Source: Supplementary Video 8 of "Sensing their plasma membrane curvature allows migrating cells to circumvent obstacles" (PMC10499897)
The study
The authors use HL-60 cells, a human leukaemia line differentiated with DMSO into motile, neutrophil-like cells, and ask what Snx33 does in migration. Snx33 belongs to the BAR domain family, proteins that bind curved membranes. They compare wild-type cells with a CRISPR/Cas9 knockout line.

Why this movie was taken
It is part of the microfluidic tests, in which cells crawl through narrow PDMS channels towards a chemoattractant (fMLP) and meet a decision point with pores of different sizes. Left panel: wild type (wt). Right panel: knockout (Snx33 -/-). Grey is bright field, showing the channel walls; white is the nuclear stain (Hoechst). Several channel units lie side by side in each panel. The methods give a channel height of 2.8 µm and constrictions of 2, 3, 4 and 5 µm in two arrangements; which branch has which width is not labelled. Wide-field, 20x objective. Printed clock 0 to 49 min over 50 frames, so about 1 min per frame. Scale bar 10 µm according to the caption.

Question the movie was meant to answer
How do cells with and without Snx33 move through a channel with a decision point, and how long does passage take?

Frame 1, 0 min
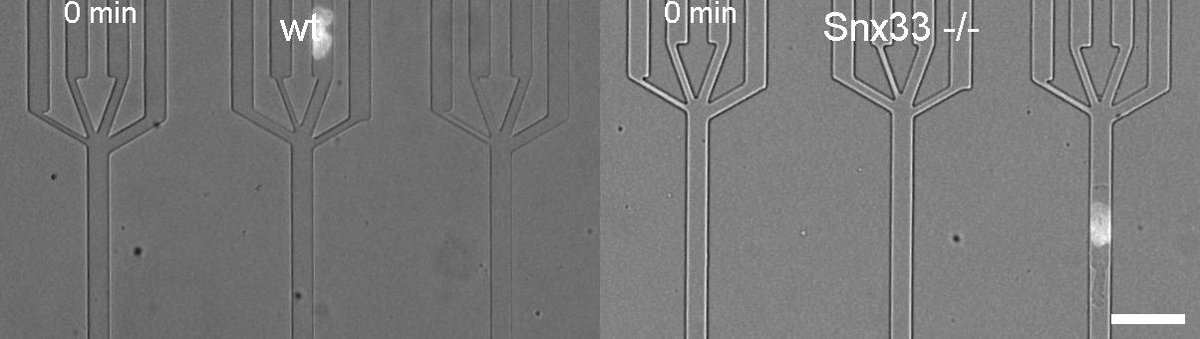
The system is a neutrophil-like HL-60 cell squeezed into a channel so tight that it touches the walls on all sides. In other work, confined leukocytes advance by actin polymerisation at the front and actomyosin contraction at the rear, while fMLP receptors orient this polarity along the gradient. HL-60 cells meeting a fork split their front, and the contest ends when one side retracts (PMC10150694). The nucleus, the largest and stiffest organelle, must deform to follow, and leukocytes can use it as a gauge to favour larger pores (PMC12307229). Snx33 binds curved membrane, so it could influence how a leading edge meets a wall and how quickly rival fronts are resolved; the knockout tests this through branch choice and passage time.

At the start, the knockout cell occupies the undivided stem below a fork. Its Hoechst-stained nucleus spans the channel and is elongated along it, with faint cytoplasm on both sides, so it has yet to face the choice if it is heading for the fork. The wild-type nucleus has already passed an inner arm and lies in the wider exit channel beyond, so its choice was not recorded. Neither direction nor speed can be read yet.

The other forks are empty and show what the cells must choose between. The arm widths fit the design steps of 2, 3, 4 and 5 µm: they increase from one side to the other in the two flanking units of each panel, while in the middle unit the inner arms are the narrowest and the widest. Both genotypes face the same layouts. On this calibration the printed bar is nearer 24 than 10 µm.

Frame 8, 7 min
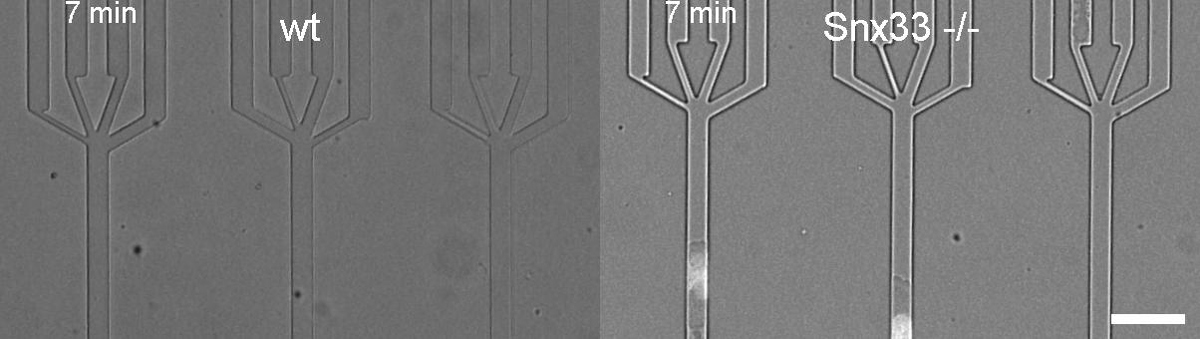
The knockout cell crosses the fork by trying several routes, and even its nucleus reverses before it commits. It crawls up the stem, covering about two nuclear lengths in the first minute. By 2 min its nucleus is split between an inner arm and the wider-looking outer arm beside it. By 4 min those lobes have withdrawn and the nucleus is drawn into a thin rod in the opposite inner arm, while the abandoned fronts shrink. It springs back to a broader shape beyond the constriction at 6 min, about 5 min after reaching the fork, and a small tail at the junction follows.

Probably actin-driven fronts compete until one wins, and rear actomyosin contraction then pushes the soft, lobed nucleus through. The nucleus did not simply settle in the widest pore.

The wild-type cell has left view by 1 min and none replaces it, so no comparison is possible yet. Two more knockout cells are now ascending neighbouring stems.

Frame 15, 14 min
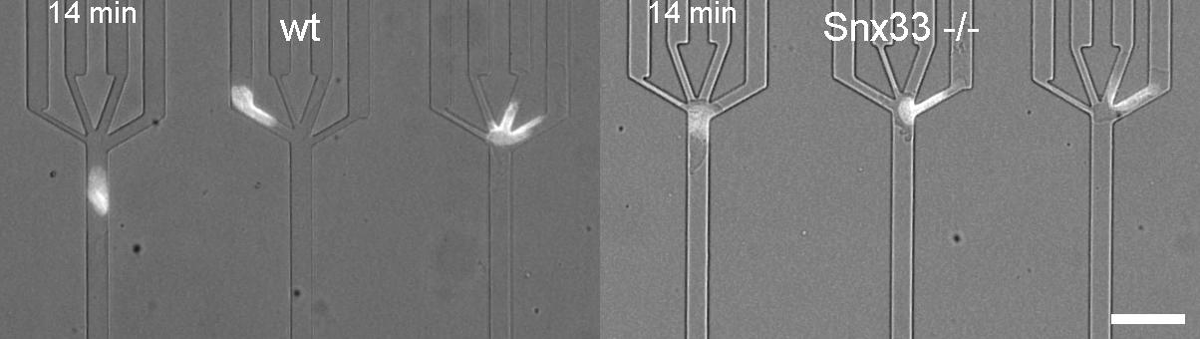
Both genotypes are now making the choice, and wild-type cells also probe several arms at once, so branched exploration is not peculiar to the knockout. By 12 min one wild-type nucleus has lobes in three arms; the lobe in an outer arm then lengthens as the others shrink, and by 14 min the whole nucleus lies in that arm. Its neighbour, whose nuclear signal was almost twice the usual length in the stem, still has nuclear prongs in two arms, and a third wild-type cell is climbing its stem.

Knockout outcomes vary. One cell passes from the fork at 9 min into an outer arm by 10 min, and another takes about two minutes. A third spreads its nucleus into an inner and an outer arm about 5 and 4 µm wide, withdraws both lobes, and at 14 min is still threading the opposite outer arm, only about 3 µm wide, so it too does not end in the widest pore. Another has just reached a fork.

Basic confined motility clearly survives without Snx33: on the arm-width calibration, knockout nuclei have climbed at roughly 22–35 µm per minute and wild-type ones at about 19–21. That hints at faster crawling, but cells are few. Delay at the fork probably reflects how quickly rival fronts retract, and it shows no clear genotype difference yet.

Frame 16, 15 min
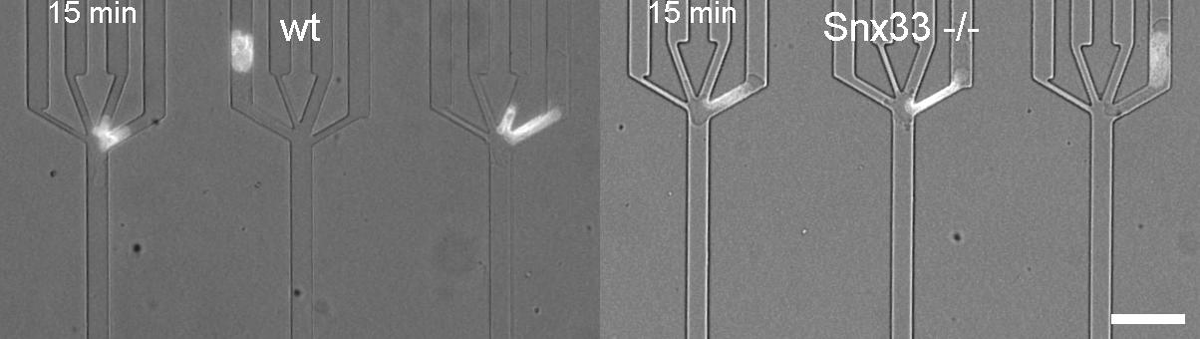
Nuclear commitment is fast once one front dominates and slow while two persist. In one knockout cell, the nucleus moves from the top of the stem wholly into an outer arm within a minute, with no side lobe visible at either time point, though a brief probe between frames could be missed. A second knockout nucleus, at its fork since 9 min, empties most of its bulk from the junction into an outer arm, trailing a rounded remnant. A third leaves its arm and broadens in the exit channel, as does the wild-type nucleus that had chosen at 14 min.

The other two wild-type cells are still undecided: one has just reached its fork and already spreads nuclear lobes into neighbouring arms, while the other remains V-shaped, its outer prong lengthening and its inner prong persisting. Probably rival fronts still pull on the nucleus while rear contraction pushes it against the junction's dividing wall.

The knockout cells are mostly further along in this minute, but that partly reflects earlier arrival. Width matters too: the quick nucleus enters an arm about 5 µm wide, whereas the slow one has chosen one of about 3 µm.

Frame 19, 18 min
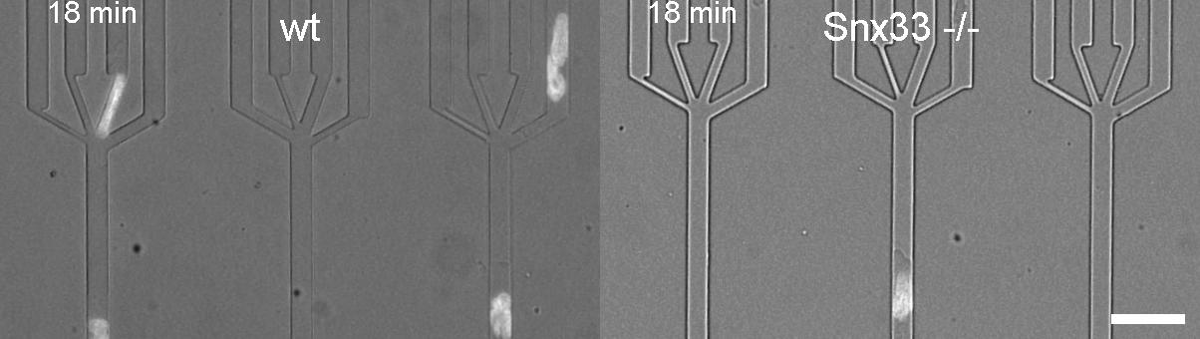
The two undecided wild-type cells settle their competing fronts by withdrawing a nuclear lobe, and the nucleus is stretched in the process. In one, the leading lobe rounds into the exit channel by 16 min while the rear lobe stays hooked into an inner arm, joined to it by a thin bridge. The hook comes free by 17 min, and at 18 min the whole nucleus is in the exit channel, still long and waisted. The other makes the opposite choice: its outer lobe shrinks, and by 17 min the nucleus is a rod in the inner arm, its rear just clearing the junction at 18 min.

The bridge suggests a soft nucleus, probably pulled forward until rear contraction frees the trailing lobe; neutrophil-like cells are known to have lobed, lamin-A-poor nuclei.

The three knockout nuclei had all reached exit channels or left view by 16 min, sooner than these two wild-type cells, though arrival times differ. New cells of both genotypes enter stems at 18 min, the knockout with cytoplasm leading its nucleus.

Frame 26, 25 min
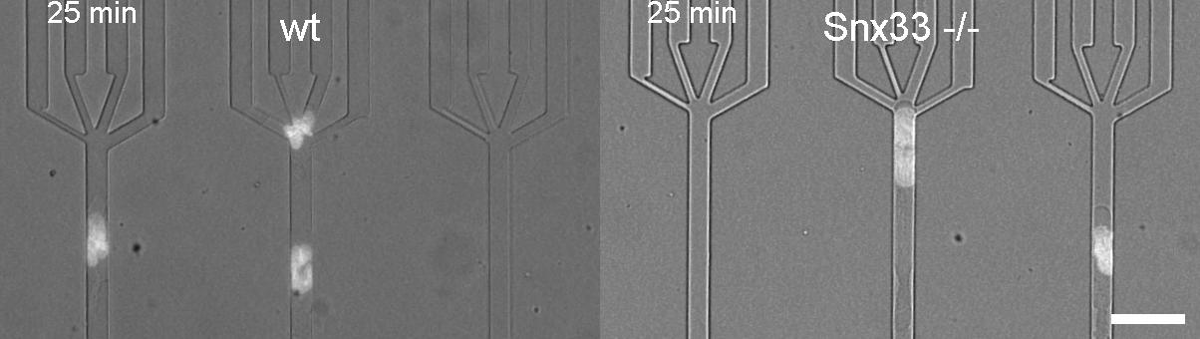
Both genotypes can resolve the fork within a few minutes, which weakens the earlier hint that knockout cells are quicker. Two wild-type nuclei just below their forks at 20 min have, by 22 min, moved into an inner arm and an outer exit channel respectively. Each follows the route of the previous cell in its unit, through arms about 4 and 5 µm wide; two pairs could be chance, or the wider pores, local resistance or chemoattractant could favour those routes.

The knockout cell splits its nucleus between an outer arm and the opposite inner arm at 22 min. By 23 min the outer lobe has withdrawn and the nucleus is a rod in the inner arm, the widest in its unit; by 24 min it is leaving through the exit. Probably one front collapses and the nucleus follows the survivor.

A long knockout nuclear signal, crossed by a dark seam, reaches the fork at 25 min, moving faster than its neighbours: perhaps a large lobed nucleus, or two cells in tandem. It is about 1.6 times the usual length, no longer than the wild-type signal that reached its fork at 12 min, so the feature is not peculiar to the knockout. A wild-type nucleus is already spreading lobes at its own fork, with more cells of both genotypes climbing.

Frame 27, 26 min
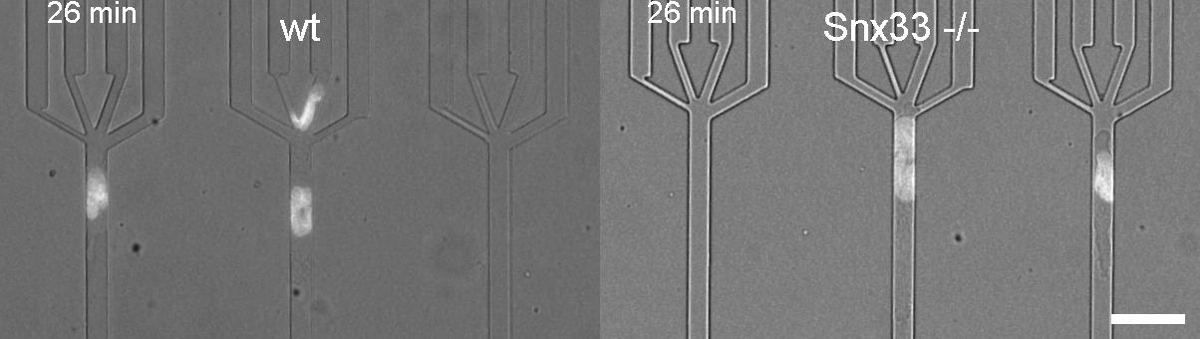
The wild-type cell at its fork is resolving its choice: within a minute its nucleus leaves the stem and withdraws from the outer arms. Most of it now forms a bright rod in one inner arm, with only a short prong hooked toward the other. Probably one front has won, and rear contraction has pushed the flexible, lobed nucleus against the dividing wall, where the losing lobe has yet to slip free.

The long knockout nuclear signal instead stalls, slipping slightly back down the stem with its length almost unchanged. Its cytoplasm may be probing the arms without enough net pull to bring the nucleus in, but no protrusions are clear; one large nucleus or two cells in tandem both remain possible.

Elsewhere, two wild-type nuclei climb about one nuclear length, and the other knockout nucleus about one and a half, with cytoplasm leading. Stem motility thus remains robust without Snx33, and the pause is local to the junction.

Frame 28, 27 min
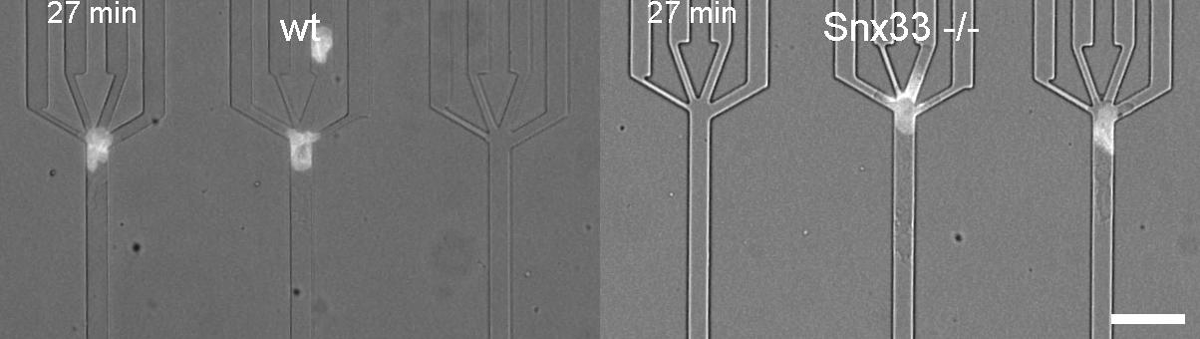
The winning front now carries the wild-type nucleus free: its hooked prong has released from the other inner arm, and within a minute the whole nucleus is through the constriction and broadening in the exit channel. This quick re-expansion fits a soft, deformable nucleus.

The wild-type cell behind it advances about a nuclear length to the vacated fork, where its nucleus already flares into short lobes toward both sides. The dark centre seen in the stem persists, probably a gap between lobes or a ring-like nucleus. The neighbouring wild-type nucleus likewise reaches its fork and widens there.

The long knockout signal resumes, so its stall was only brief. Its front extends into one inner arm, a small lobe points toward the opposite outer arm, and its rear rises almost to the junction. It remains continuous, but one nucleus or two is still unsettled. The other knockout nucleus also arrives, so three cells across both genotypes begin the choice nearly together, a fairer comparison than before.

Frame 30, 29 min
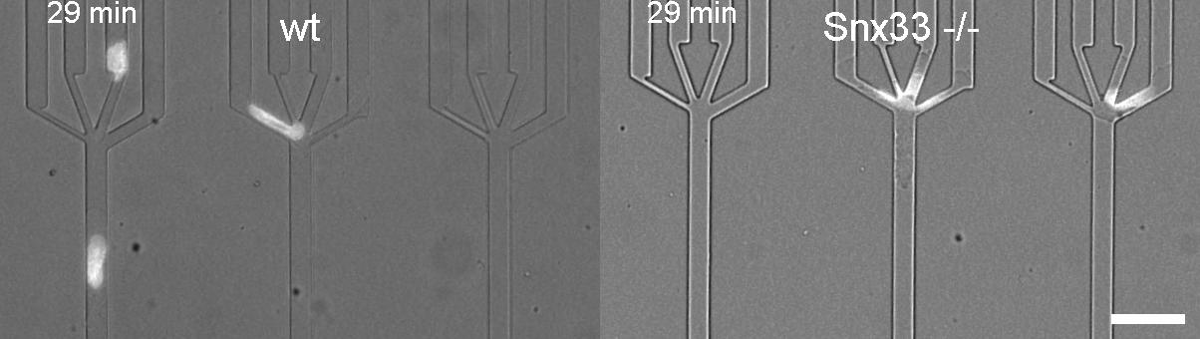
The two wild-type cells settle their competing fronts while both knockout cells keep theirs. In the faster wild-type cell, the nucleus goes from the fork to a rod in an inner arm by 28 min, then shortens and broadens in the exit channel by 29 min. In the other, the nucleus first stretches between opposite outer arms, then withdraws one lobe within a minute and lies mostly in the surviving arm, the wider of those two.

The long knockout nuclear signal instead spreads into three arms, most of it in the inner one, the widest in its unit, with cytoplasmic fronts visible ahead of the lobes, while its tail shortens up the stem. Rear contraction probably keeps feeding the cell into the fork although no front has yielded. The single visible tail favours one large cell over two, but does not prove it. The other knockout nucleus stays split between adjacent outer and inner arms, its rear almost out of the stem.

The delay thus looks like slow front resolution rather than poor propulsion. Each knockout here has a wild-type counterpart facing the same arm layout, so geometry alone does not explain the difference, but four cells cannot establish a Snx33 effect. A new wild-type cell climbs the stem.

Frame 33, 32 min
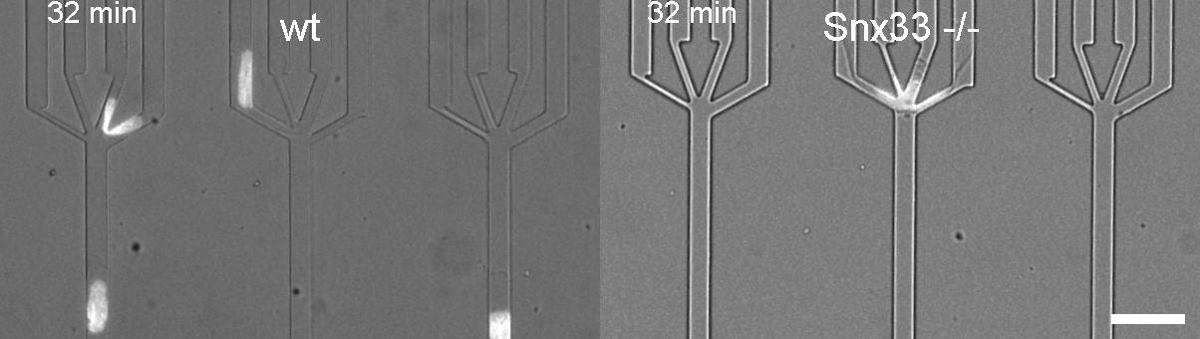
Choosing a front and clearing the arm prove to be separate steps. One knockout nucleus, split between two arms at 29 min, lies wholly in the outer exit channel by 30 min, with only a cytoplasmic tail at the junction. The wild-type nucleus that had already won its outer arm barely moves until 30 min, bends around the corner at 31 min and straightens in the exit channel at 32 min. Both reached their forks at about 27 min, so this knockout finished first, though through an arm about 5 µm wide rather than 4, which weakens my earlier contrast between genotypes.

The long-signal knockout remains the outlier, its nucleus still spread over three arms. Its tail shortens from far down the stem to the junction, while cytoplasm occupies both outer exits. The rear thus retracts without a winner, probably because opposing fronts balance; the single retracting tail further favours one large cell. Its inner lobe, dominant until 31 min, weakens at 32 min.

Another wild-type cell climbs to its fork and by 32 min is stretched into a thin-hinged V across neighbouring arms, while new wild-type cells enter two stems.

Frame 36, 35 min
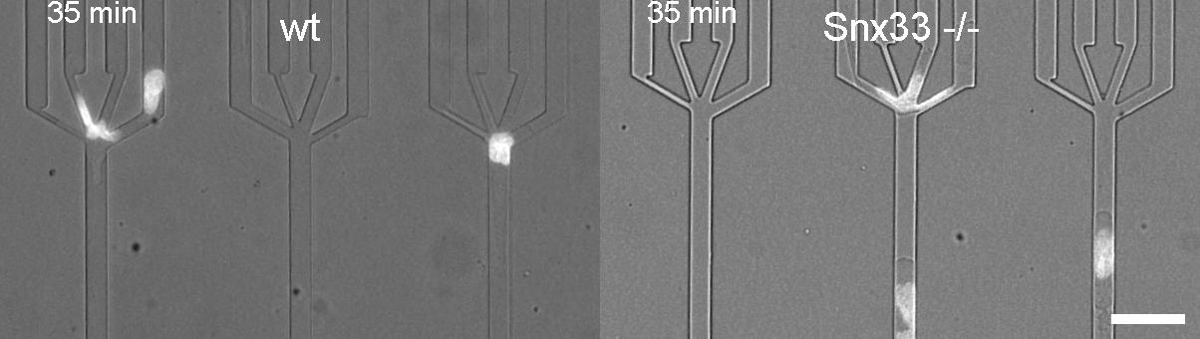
Winning a front clears the arm quickly in a wild-type cell, while the long-signal knockout stays deadlocked. The wild-type V-shaped nucleus withdraws its inner lobe by 33 min, becoming a rod in the outer arm. It bends into the exit channel at 34 min and broadens there at 35 min, its rear still tapered. Once the rival front yields, rear contraction probably drives the soft nucleus through.

The next wild-type cell climbs about one and a half nuclear lengths per minute to the vacated fork. By 35 min it has threaded a thin lobe into the opposite inner arm and a shorter one toward its predecessor's outer arm, so it has not simply followed that route. Another wild-type nucleus reaches its fork still compact.

The knockout nucleus keeps lobes in three arms about ten minutes after arriving, with no tail left in the stem, so fully gathering the rear was not enough to choose a winner. The contest is not static: by 34 min the inner lobe has faded while one outer lobe lengthens, and at 35 min both changes partly reverse. Probably tension through the shared cell body makes the fronts seesaw, as between competing protrusions in other branched cells (PMC12757058). A second knockout cell now climbs behind it, cytoplasm leading; another ascends an empty unit.

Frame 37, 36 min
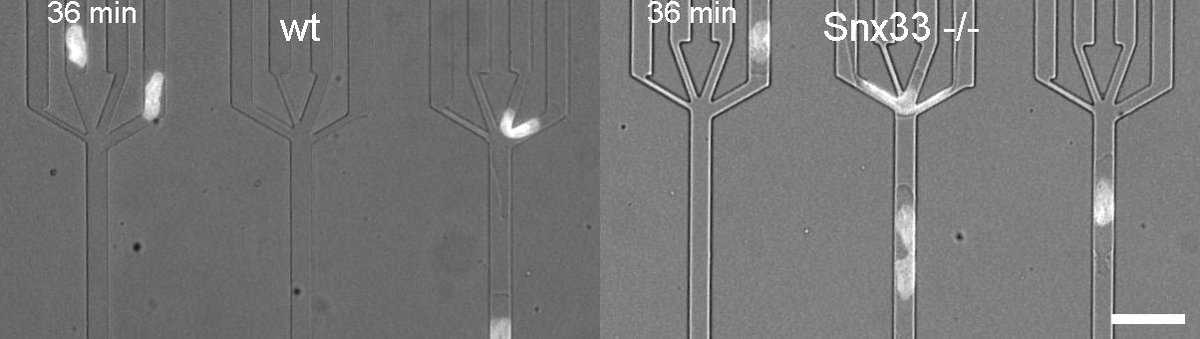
The wild-type cell that was split at its fork has resolved the choice within a minute: its short outer lobe has withdrawn, and the whole nucleus has passed through the inner arm and re-expanded in the exit channel. That arm is about 3 µm wide, so it gave up the 5 µm one its predecessor had taken. The predecessor made no headway in the outer exit, so clearing an arm need not mean steady progress. Another wild-type nucleus, compact a minute ago, has folded into a V across adjacent inner and outer arms while a thin tail trails down the stem, so front competition probably begins before the rear has gathered.

The deadlocked knockout still spans three arms, but its inner lobe, which had revived a minute ago, dims sharply and its nuclear signal shifts back toward one outer arm. That front may now be yielding, or the contest may simply be swinging again.

The knockout climbing behind it has another long, notched nuclear signal: one lobed nucleus or two cells in tandem. A further knockout nucleus appears in an outer exit above a stem that was empty at 35 min, so it probably backtracked from beyond the field.

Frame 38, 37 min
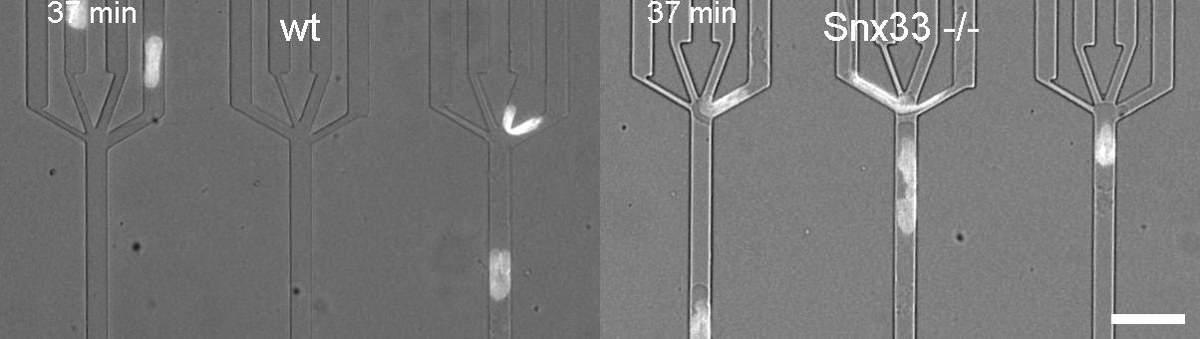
The deadlocked knockout cell is finally giving up a front: its inner nuclear lobe, which faded, revived and faded again over the last few minutes, is gone, leaving the nucleus stretched between opposite outer arms with most of its signal in one. A three-way contest has thus become two-way, and the cell has abandoned the widest arm of its unit, about 5 µm, for one of about 4 µm or, on the other side, 3 µm. The knockout cell behind it climbs about two-thirds of its long nuclear length and nearly reaches the junction; contact might add a push, but the lobe was fading before it arrived.

Backtracking is now directly visible in another knockout cell, supporting my earlier guess. Its nucleus moves from the outer exit down into the arm, while cytoplasm bulges into the junction and a granular rear trails in the exit. Probably its polarity has reversed, or locally diverged from the fMLP gradient; another cell is climbing the stem toward it.

The wild-type V-shaped nucleus keeps both prongs, thinner now, although its stem tail is no longer visible, so rear retraction has again preceded the choice. Climbing cells of both genotypes still cover about a nuclear length.

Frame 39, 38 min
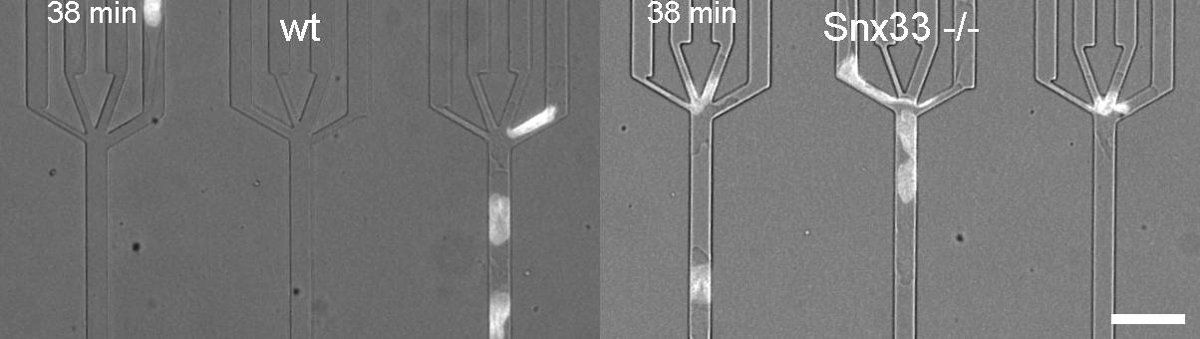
The backtracking knockout cell is choosing again: its nucleus has left the outer arm, reached the junction and pushed a lobe into the adjacent inner arm rather than continuing down the stem. Commitment is thus reversible even after the nucleus has cleared an arm; a new front probably outcompeted the old one, perhaps guided back by the fMLP gradient.

The deadlocked knockout is breaking free. Most of its nucleus now bulges around the corner into one outer exit, while a thin strand still crosses the junction toward the opposite arm. The losing front therefore probably still resists. The cell behind it has closed up to the junction, so a push could now contribute.

The wild-type V-shaped nucleus has resolved within the minute, withdrawing its inner prong to become a rod in the outer arm, about three minutes after arrival. The next wild-type cell climbs one nuclear length with its cytoplasm leading, and another follows. A third knockout nucleus reaches its fork and immediately spreads lobes sideways, so exploration again starts on arrival.

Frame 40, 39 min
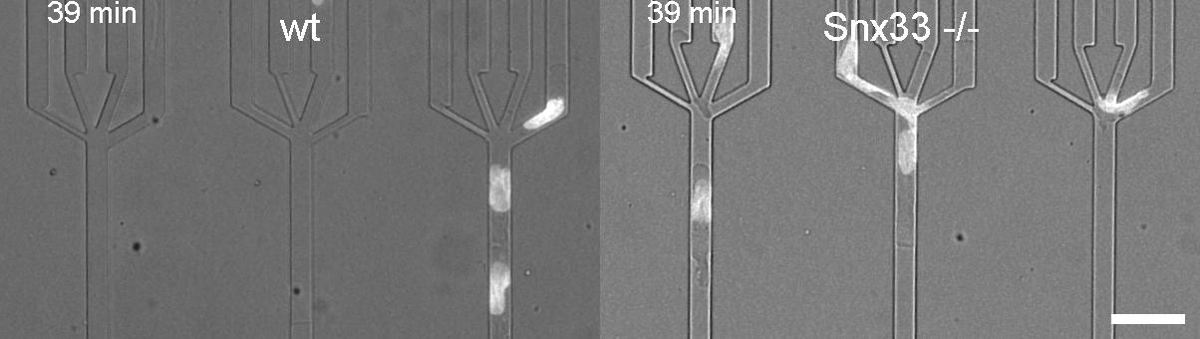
The knockout cells resolve their forks quickly this minute, including the one that had reversed. Its nucleus passes through the newly probed inner arm and lies, elongated, in that exit channel, so the detour ended in a real change of route. A cell had been climbing toward it, but the two were still well apart, so crowding probably did not force the switch. That climber now covers about two nuclear lengths, faster than the wild-type pair, which advance only a little over half a length each behind an occupied fork.

The long-deadlocked knockout draws its strand out of the losing outer arm and feeds more nucleus into the opposite exit, probably because the losing front finally let go. The follower's nucleus enters the junction as this happens; the two signals touch, so a push from behind remains possible. The third knockout withdraws lobes from one side and stretches into the other outer arm.

The wild-type rod clears its arm's entrance and bends around the corner, again showing a pliable nucleus.

